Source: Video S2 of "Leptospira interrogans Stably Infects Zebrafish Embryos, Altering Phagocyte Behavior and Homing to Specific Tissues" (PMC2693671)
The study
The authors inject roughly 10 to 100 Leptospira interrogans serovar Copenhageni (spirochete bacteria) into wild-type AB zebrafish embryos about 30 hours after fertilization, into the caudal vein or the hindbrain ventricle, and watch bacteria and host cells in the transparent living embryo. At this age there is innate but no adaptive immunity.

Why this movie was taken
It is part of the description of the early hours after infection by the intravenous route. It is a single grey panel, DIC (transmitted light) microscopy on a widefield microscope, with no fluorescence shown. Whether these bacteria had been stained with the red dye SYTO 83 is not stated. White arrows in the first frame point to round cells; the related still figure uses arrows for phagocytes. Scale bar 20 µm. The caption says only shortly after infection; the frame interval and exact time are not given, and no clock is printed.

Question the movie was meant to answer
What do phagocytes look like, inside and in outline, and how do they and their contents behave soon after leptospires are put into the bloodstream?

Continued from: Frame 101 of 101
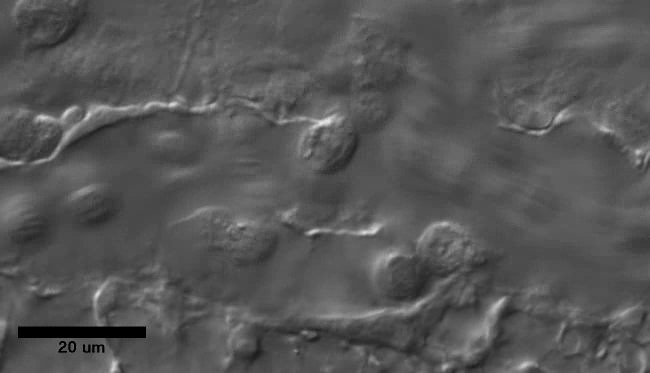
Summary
In the embryo's vein, phagocytes resist blood drag by adhering to vessel walls, while actin remodelling probably lets them reshape and crawl. No clock is given, so times are frame numbers. At frame 1, granular, mostly rounded cells 8–10 µm across sit among streaming blood. The later-arrowed cell rounds up (12–16), sends a thin sheet toward the upper wall and fills it (17–29), then advances another sheet past the partition's near end (37–44) and pours its contents after it (50–57), so that by 70 it lies on the partition's other side, some 12 µm from its place at 22. It spreads to about 16 µm at 101. The right-hand cell extends and withdraws a process (36–48), then leaves the partition (84–97). The central cell alternates between wedge, oval and round shapes along the upper wall. The cell above the lumen, the third cell arrowed in frame 1, puts out fine processes and pointed sheets (12–43), then a tail (45–60). Focus wavers and the whole field drifts by 3–4 µm, but the cells also move relative to the fixed partition and walls, so real movement occurred. Red cells passed or paused.

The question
The movie answers partly. It shows outline and behaviour well: the phagocytes are granular, round to irregular cells (1, 50, 70) with ragged edges, tapered processes (44) and thin sheets (38–42, 101), staying attached while changing shape. Their interiors hold coarse granules and vacuole-like bodies (22–29, 50, 91–101) that rearrange, although focus changes make individual bodies hard to follow. It does not show what those bodies are. No leptospire, engulfment or digestion is identifiable. DIC can show a free leptospire as a thin thread in still ventricle fluid, as in the study's first movie, but it cannot separate a loaded phagosome from other vesicles or a folded nucleus. Without uninfected embryos, the movie cannot link this activity to infection. Macrophages and neutrophils are not distinguished.

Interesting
1. The bright partition, about 13 µm long, and a short fold at its near end keep their places relative to the vessel walls from frame 1 to 101 while phagocytes come and go around them. They could be an endothelial pillar, fold or mesh edge dividing the vein and offering a foothold; pillars in the zebrafish caudal vein plexus average 1.7 µm wide and 11 µm long [PMC10706262]. Moderate confidence; image endothelium with *kdrl*:GFP in three dimensions.

2. Nucleated red cells pause beside phagocytes (39–42, 62–73) and leave without visible uptake; another, in the wall gap from 95, is still there at 101, seemingly joined by a faint column to the phagocyte above the lumen. This could mean weak adhesion, local slow flow, or phagocyte contact. Pausing is fairly sure, its cause is not; track *gata1*-labelled red cells with flow mapping, in infected and uninfected embryos.

3. Two phagocytes change position relative to the partition: the arrowed cell passes around its near end (38–70), and the right-hand cell abandons its far end, ending 7–8 µm away near the lower wall (50 versus 101). They may be patrolling vessel walls rather than waiting at fixed posts. Moderate confidence, since focus changes interrupt tracking; follow *mpeg1*- and *mpx*-labelled cells in confocal stacks with fluorescent leptospires and an actin reporter, then inhibit Arp2/3.

